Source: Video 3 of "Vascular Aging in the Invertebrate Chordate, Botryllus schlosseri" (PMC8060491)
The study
The authors compare young and old colonies of the colonial ascidian Botryllus schlosseri. They study its transparent blood vessel network, which lies outside the zooids (bodies) in a clear matrix, the tunic, and ends at the colony edge in finger-shaped ampullae.

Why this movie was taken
It is the young-colony half of a young/old comparison of a drug treatment. Part of the vasculature of a live young wild-type colony (under 4 months in the results text) is filmed in filtered seawater with 400 µM BAPN, an inhibitor of lysyl oxidase, the extracellular enzyme needed for collagen cross-linking. Fluorescent BSA injected into the vessels labels vascular cells (Alexa 488 in the caption, 594 in the methods); it is shown in greyscale. Single panel, fluorescence stereomicroscope. The caption gives one image every 10 min for 16 h, but this file has only 30 frames, so the time per frame is uncertain. No clock or scale bar is seen in the first and last frames.

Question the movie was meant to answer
Do the vessels and ampullae of a young colony change during BAPN exposure, and if so how, where and when?

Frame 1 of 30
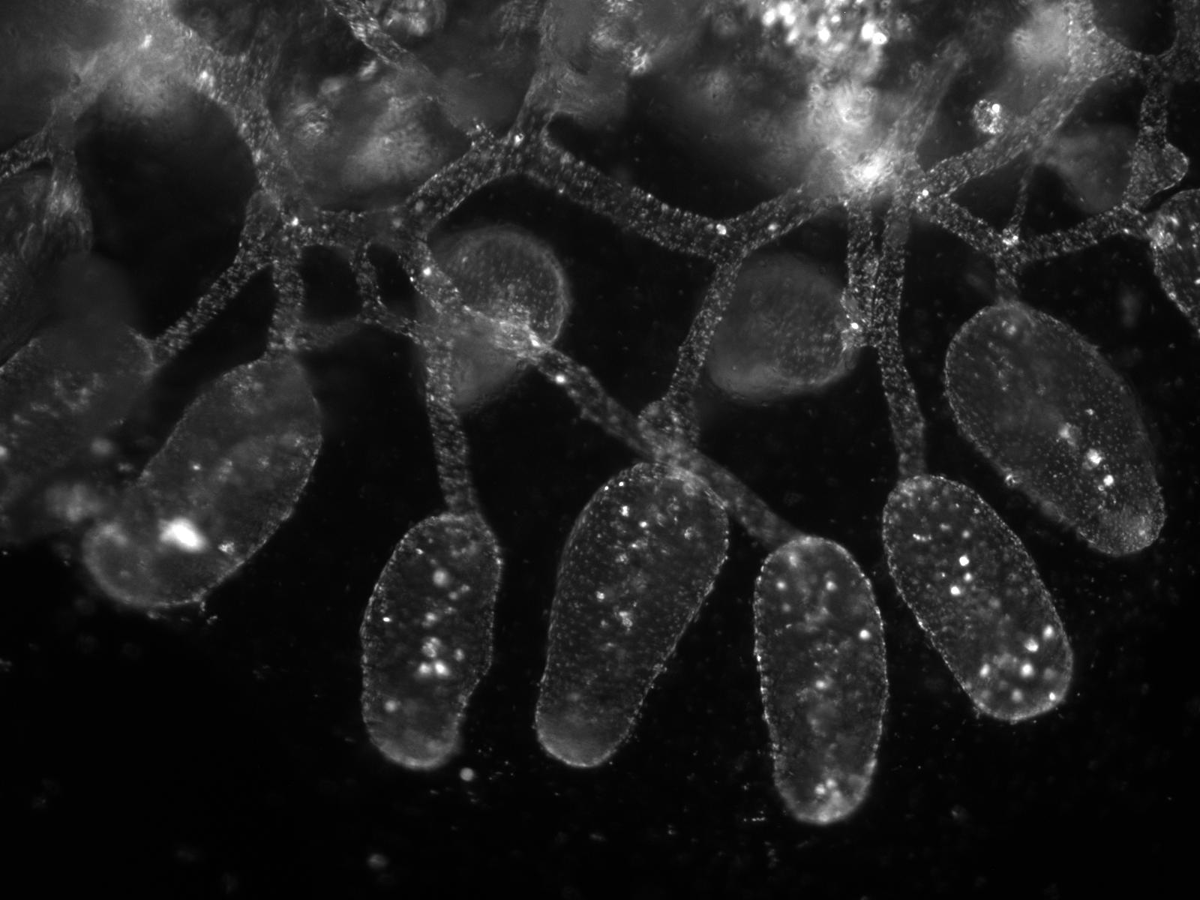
This is the edge of a colony's shared circulation: narrow vessels branch from the zooid side and end in blind, sac-like ampullae within the tunic. In *Botryllus* each vessel is a single epithelial layer, inside out compared with a gut: its basal side and collagen-containing basal lamina face the blood, and its apical side faces the tunic. Zooid hearts pump blood through with periodic reversals, and contracting ampullae help move it.

Vascular cells have taken up the injected BSA, probably into endocytic vesicles, so fine puncta pepper the walls and trace the ampullar outlines. The larger, brighter spots in the ampullae are probably labelled blood cells, such as phagocytes, or clumps of tracer.

BAPN blocks lysyl oxidase, so newly deposited collagen should go uncrosslinked. The experiment asks whether these cells need ongoing crosslinking to hold their shape; in earlier *Botryllus* work, inhibition made vessels regress toward the zooids.

For now the network looks intact. The ampullae are long and distended, with smooth outlines, well out from the zooids on slender, apparently unbroken stalks, which suggests the wall still withstands blood pressure. A few rounder, blurred ampullae nearer the zooids probably lie at another depth. One frame cannot show flow or contraction.

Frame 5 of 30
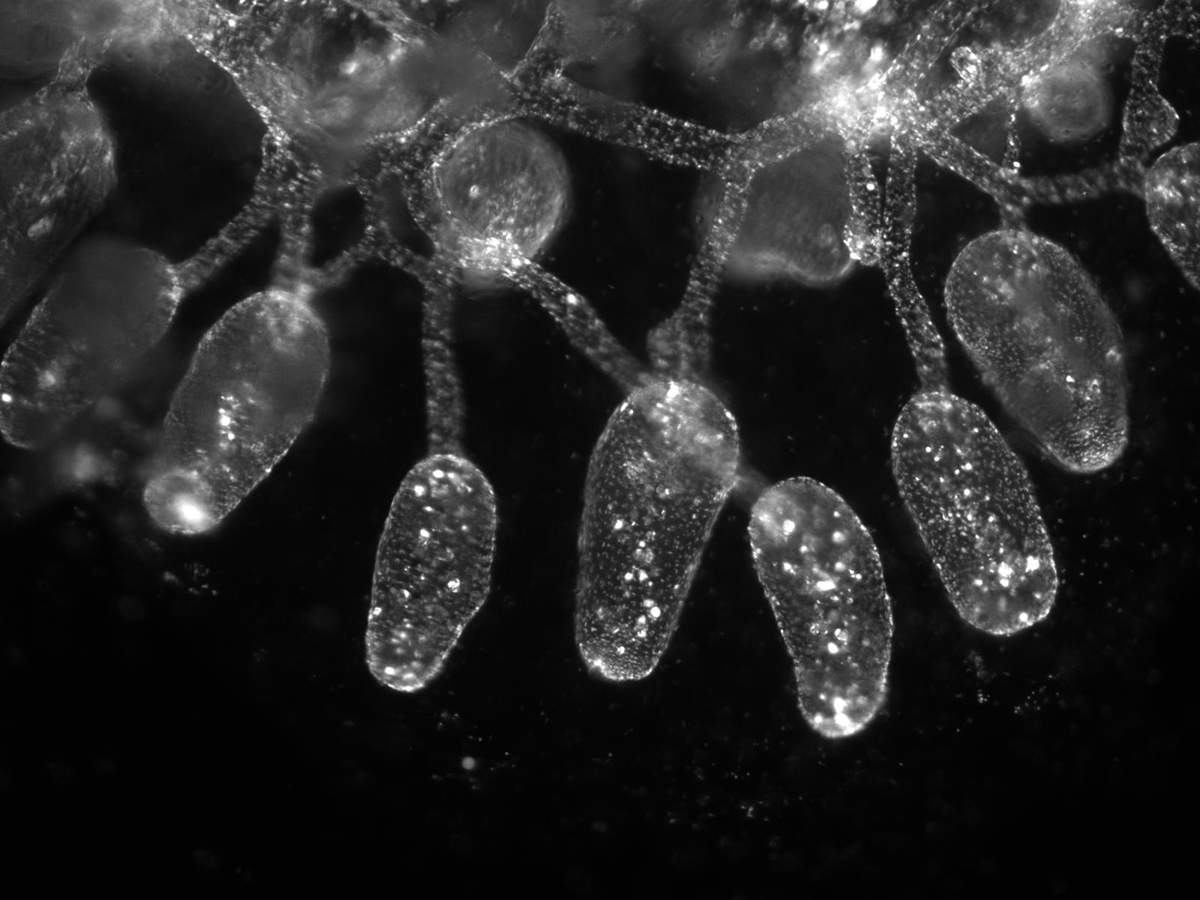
The network has begun moving toward the zooids without breaking up, an early retraction consistent with BAPN weakening the collagen-rich matrix. Every in-focus ampulla withdraws inward over successive frames, while a speck beyond their tips hardly moves. Branch points travel nearly as far as the tips, and several stalks keep about their length, so most of this displacement is shared by the vessels; modest ampullar shortening adds the rest. Some could be a shift of the whole colony if that speck lies on the glass.

Superimposed on this, several ampullae narrow, then partly refill by the current frame, probably through contraction or blood redistribution. That reversible cycle cannot explain the one-way movement of the branch points. Bright spots rearrange inside the ampullae, so contents remain mobile.

Probably the vascular cells sense softened basal lamina through integrins and change their contractility, but the frames cannot show this. Wall puncta look brighter. The total signal of two isolated sacs rises by over a third as their area falls slightly, and the outside speck does not brighten, so crowding alone cannot explain it; incoming labelled cells or further uptake could.

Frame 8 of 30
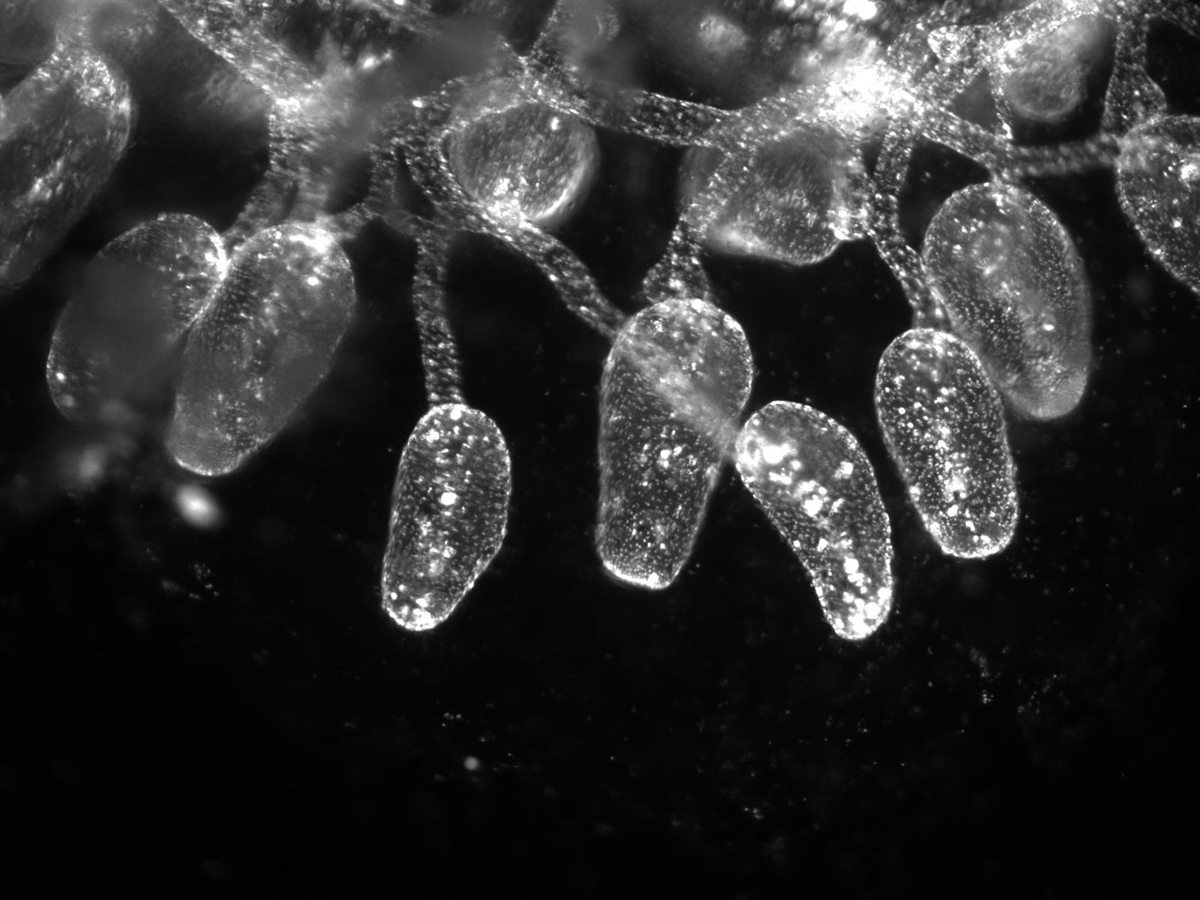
Stalk shortening now accounts for much of the retraction, so the vessels are regressing rather than only being carried inward. The bright vascular hub on the zooid side hardly moves, while the ampullae beyond it travel inward steadily, without recoil. Their stalks lose roughly a tenth to a quarter of their length and the ampullae only several percent. A uniform colony shift cannot explain that difference, though it may still add to the motion.

The bright spot that looked like part of one ampullar tip stays behind as the tip withdraws, so it lies outside the vessel. The ampullae also converge, with neighbours now touching or overlapping, but remain distended on unbroken stalks, with no visible leak.

In earlier *Botryllus* work, BAPN lowered integrin-linked FAK signalling; vascular cells died, were extruded into the lumen and were eaten by blood phagocytes, keeping the tube sealed. Similar cell loss, or contraction, could shorten these stalks. The sacs brighten by about a quarter while keeping nearly the same area, so their denser puncta are not by themselves evidence of crowding. Luminal spots look more clustered, but no extrusion is resolved.

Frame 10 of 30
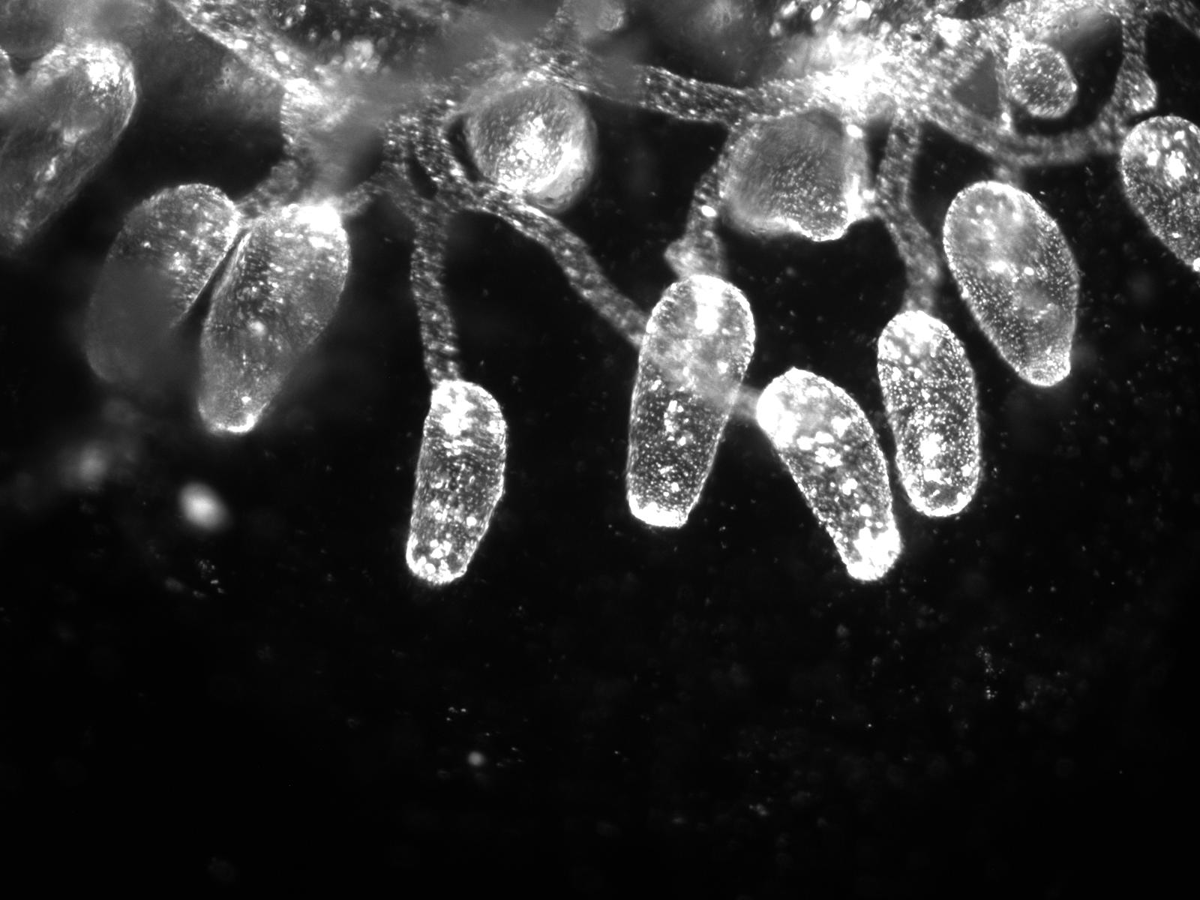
The ampullae now deflate together, on top of the continuing retraction. One ampulla is still swollen against its neighbour midway through this interval, but by its end nearly all the in-focus sacs are shorter and slimmer. Several lose roughly 10–15% of their length and more of their width. Ampullar shortening now contributes at least as much to tip withdrawal as stalk shortening, a shift from frame 8. Gaps reopen between neighbours because the sacs have narrowed.

With stalks still continuous and no visible leak, blood has probably drained back through them toward the zooids. A near-simultaneous loss suggests coordinated contraction or a fall in shared blood pressure; with samples this sparse, it could still be a phase of normal ampullar pumping. A small ampulla near the hub shrinks through both steps, a better candidate for regression.

Wall puncta pack more densely, especially at the narrowed tips. Two isolated sacs lose over a quarter of their area while their total signal changes little, as expected if the same epithelium and its label now cover less area, although the brightest spots saturate. Cell extrusion remains unresolved.

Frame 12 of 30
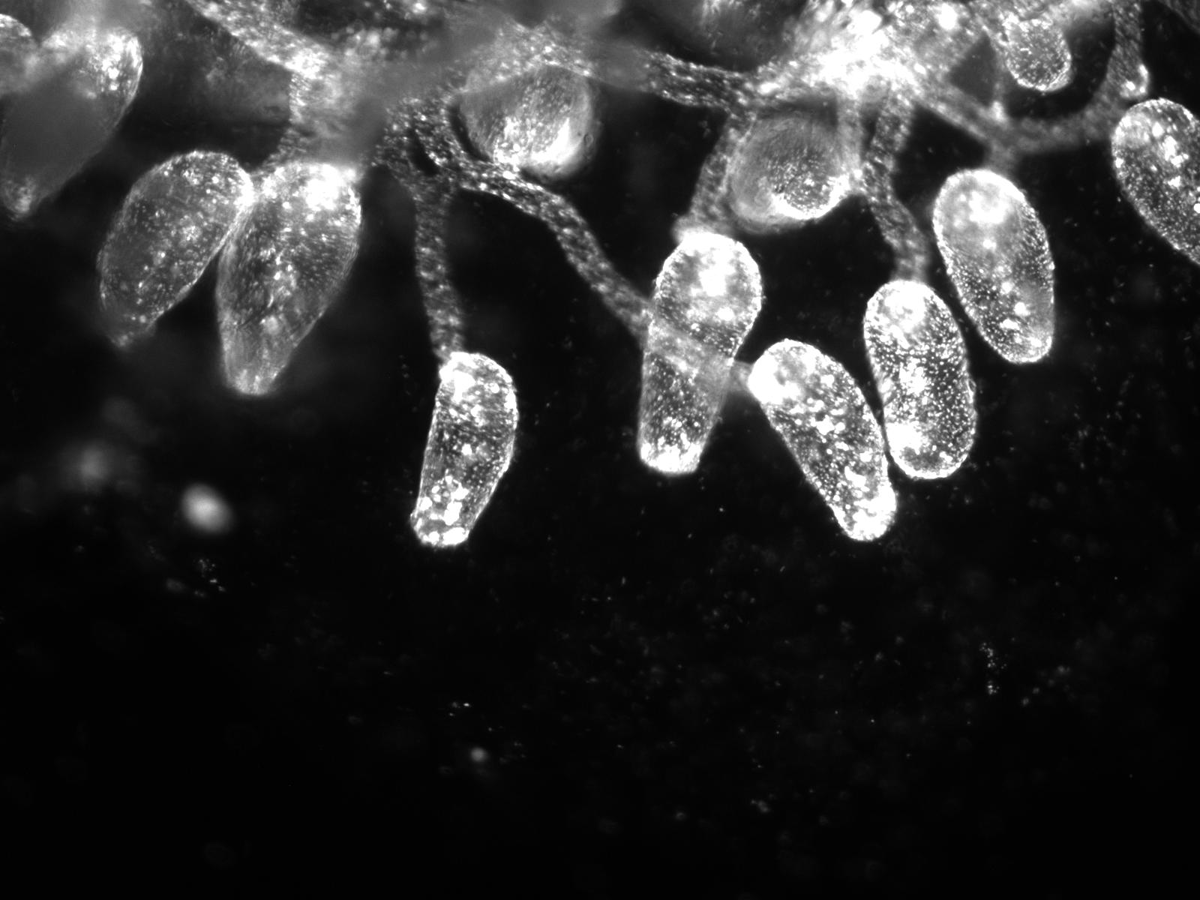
The vasculature keeps withdrawing toward the zooids, while the ampullae change volume on a separate, faster cycle. Ampullar tips and bases move inward through both steps, while the bright spot left behind in frame 8 stays put. The hub and branch points now shift inward too, so the retraction includes proximal vessels or the whole colony body. Stalks still shorten a little, most clearly where one ampulla draws up close to a bulge on its stalk.

The shared deflation in frame 10 now looks partly reversible: one ampulla stays slim, then widens and touches its neighbour again, and pinched tips beside it round out. This favours contraction and refilling from the common blood supply over permanent collapse. The small ampulla near the hub stops shrinking, weakening my regression reading. A deeper ampulla beside the hub does look progressively smaller, although focus could contribute.

Luminal spots rearrange and stalks look continuous, so the network probably remains sealed and perfused. Weakened matrix anchorage is a plausible cause of the retraction, but it is not visible here.

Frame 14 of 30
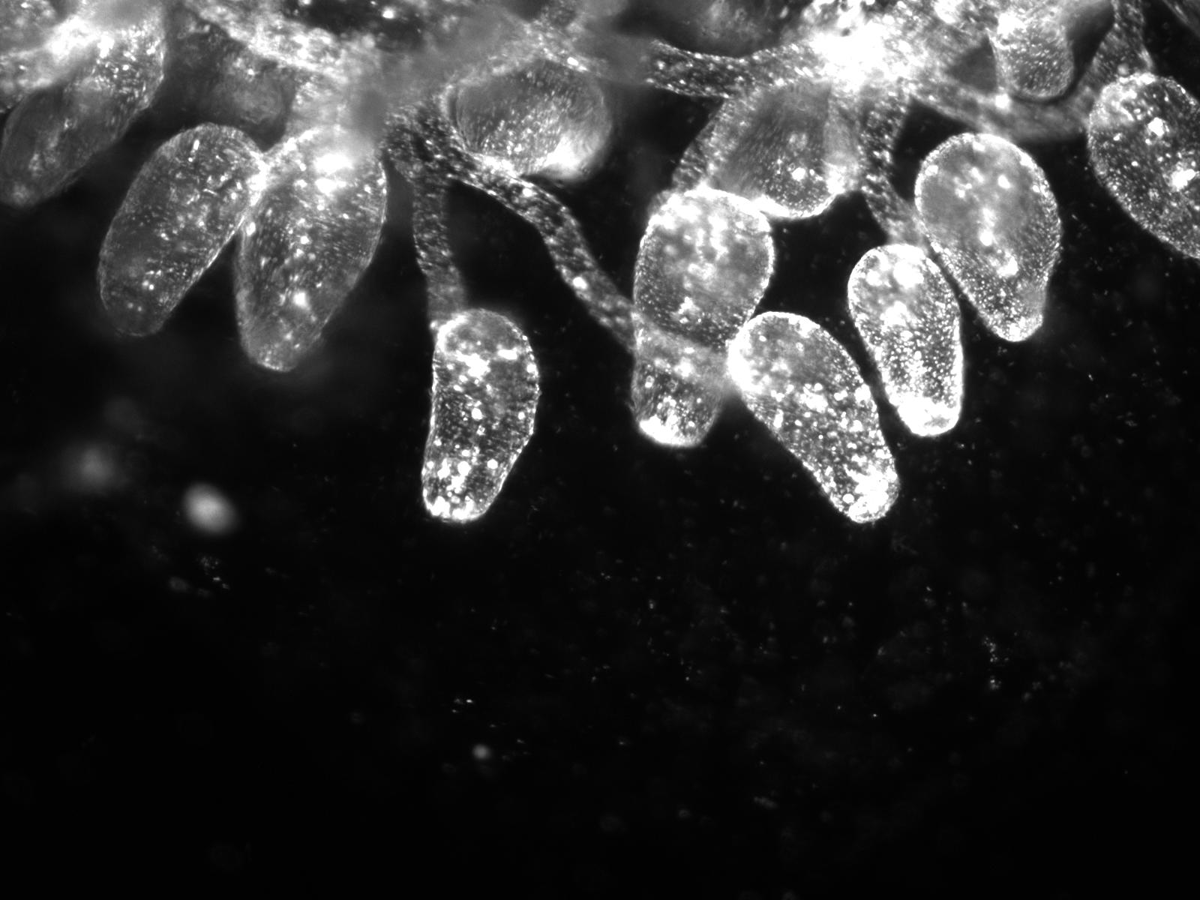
The ampullae refill together while their vessels keep shortening, which separates the reversible blood-volume cycle more clearly from the lasting retraction. The sacs first withdraw with slight further slimming; then most widen abruptly by roughly a fifth, mainly in their stalk-side halves, and several lengthen. Their bases still move inward past nearly stationary outside specks, while tips withdraw less because filling partly offsets retraction. One ampulla stays slim, so filling is uneven.

Luminal spots spread out from clumps near the bases, as expected if blood enters through open stalks. Wall puncta space out over the swollen halves but stay crowded at the narrow tips. In *Botryllus*, ampullar tip cells are taller than those of the sides, so the tips may stretch less; local contraction is another possibility.

The deeper ampulla beside the hub also enlarges, so its apparent shrinkage in frame 12 was probably reversible deflation. The walls still hold pressure without a visible leak despite BAPN.

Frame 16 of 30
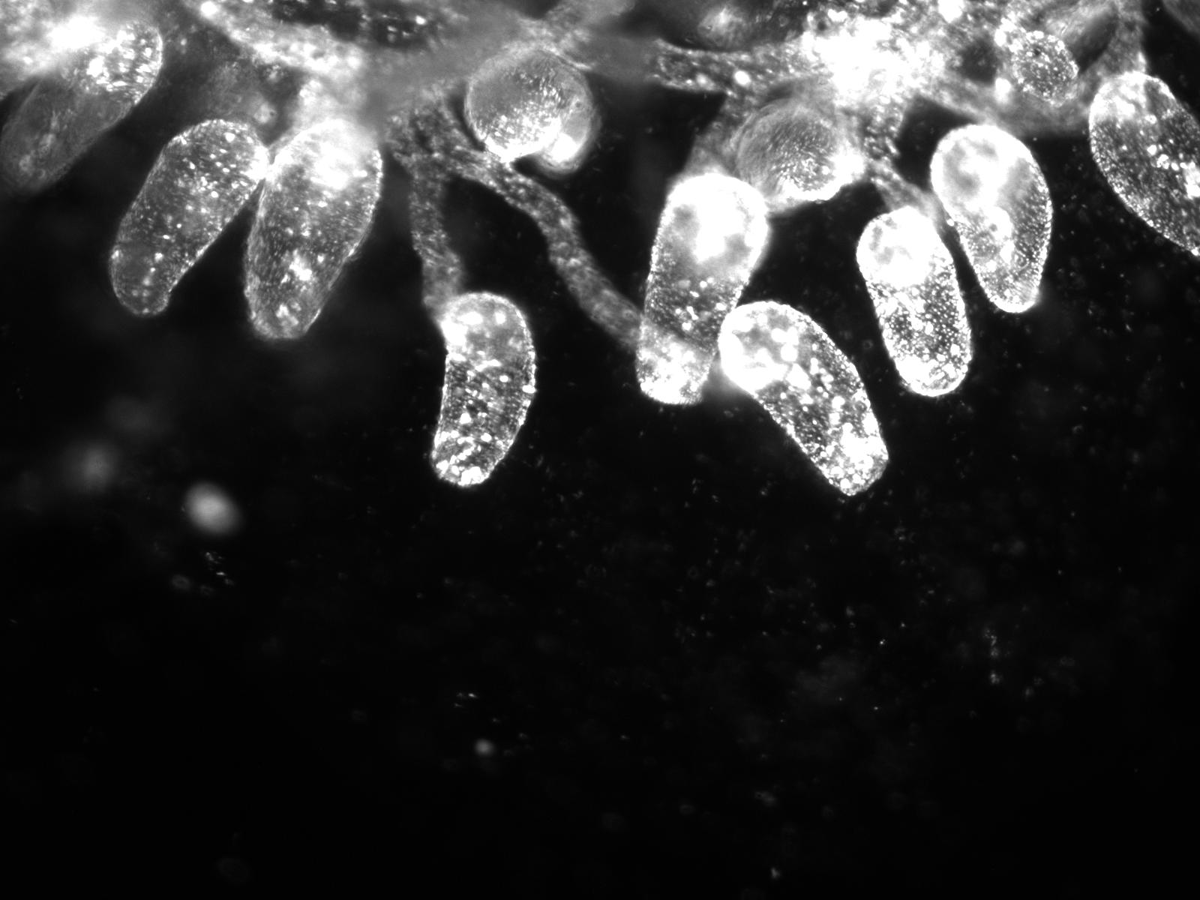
The ampullae deflate again, so the refilling in frame 14 was transient, while retraction continues underneath. Most sacs slim and shorten first, some by about a tenth, and the deeper ampullae beside the hub also shrink; several then widen slightly without regaining their earlier size. One ampulla keeps its length yet moves bodily inward while the hub stays almost still, so its stalk must be shortening. Specks outside the vessels barely move.

As the sacs empty, bright material gathers in their stalk-side halves and remains there. Labelled blood cells are probably being swept toward the stalks and packing there; in other work, ampullae also act as blood-cell reservoirs. Crowded wall cells or debris from dying cells could contribute, but saturation hides individual cells.

A pinched tip from frame 14 rounds out even as neighbouring sacs lose volume. This favours local, reversible tip contraction over the stiffer-tip explanation I offered then. The stalks and outlines still look unbroken, with no visible leak.

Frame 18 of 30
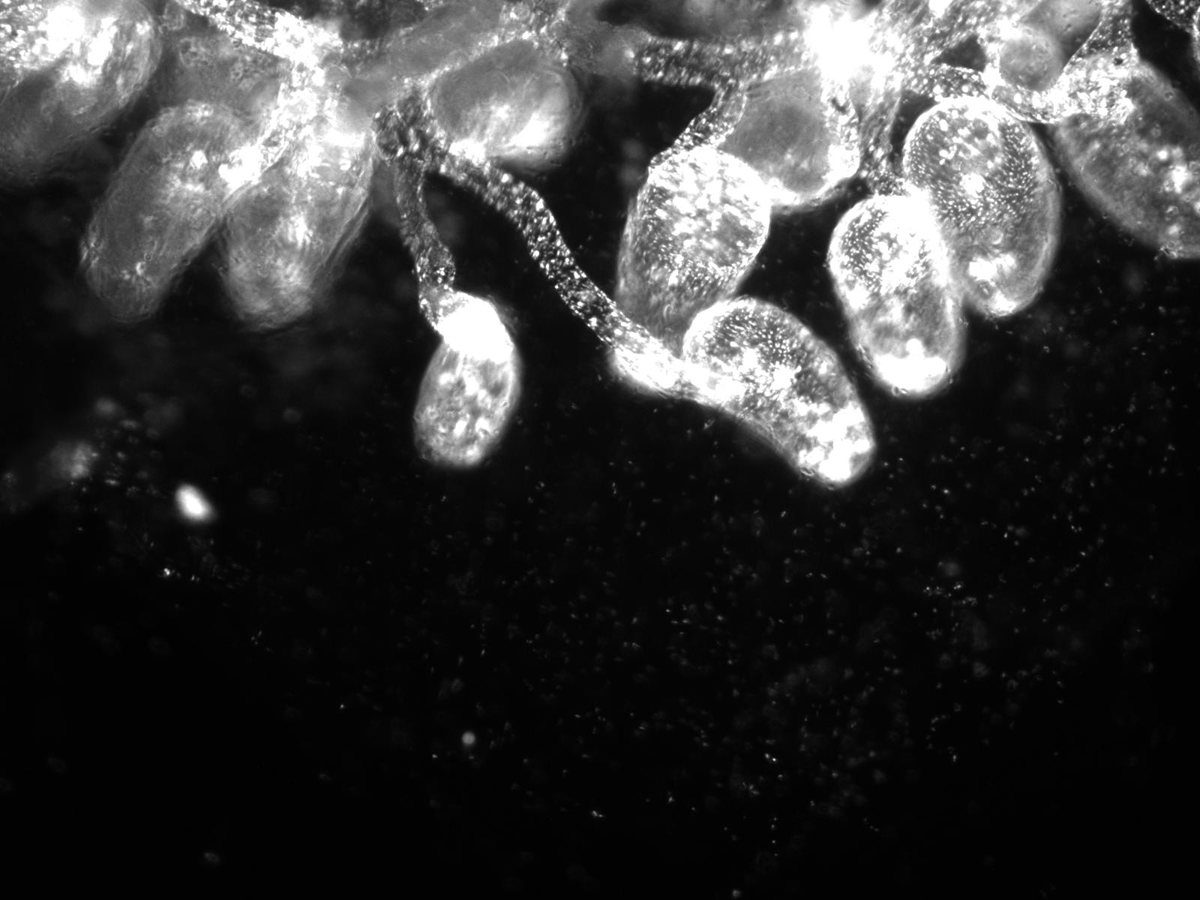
The ampullae refill again, but one then empties alone, so their volumes are not set only by shared blood pressure. Most sacs first widen, the sharpest by roughly a third, and stay full. One on a slender stalk swells with them, then loses about a fifth of its length and width while its neighbours hold theirs. Local contraction of its wall, pushing blood back up the stalk, is the likeliest cause.

Bright contents follow the volumes: they loosen from the stalk-side halves of filling sacs and gather near several tips, but pack densely at the stalk end of the emptying one. This supports my frame 16 idea that mobile, probably labelled blood cells are swept by flow, perhaps jamming at the narrow outlet.

Focus has shifted, so sharper stalk puncta and the broadest, blurred outlines say little. Outside specks moved too; allowing for that, tips retract little except on the emptying sac, probably because refilling masks retraction. The stalks still look continuous.

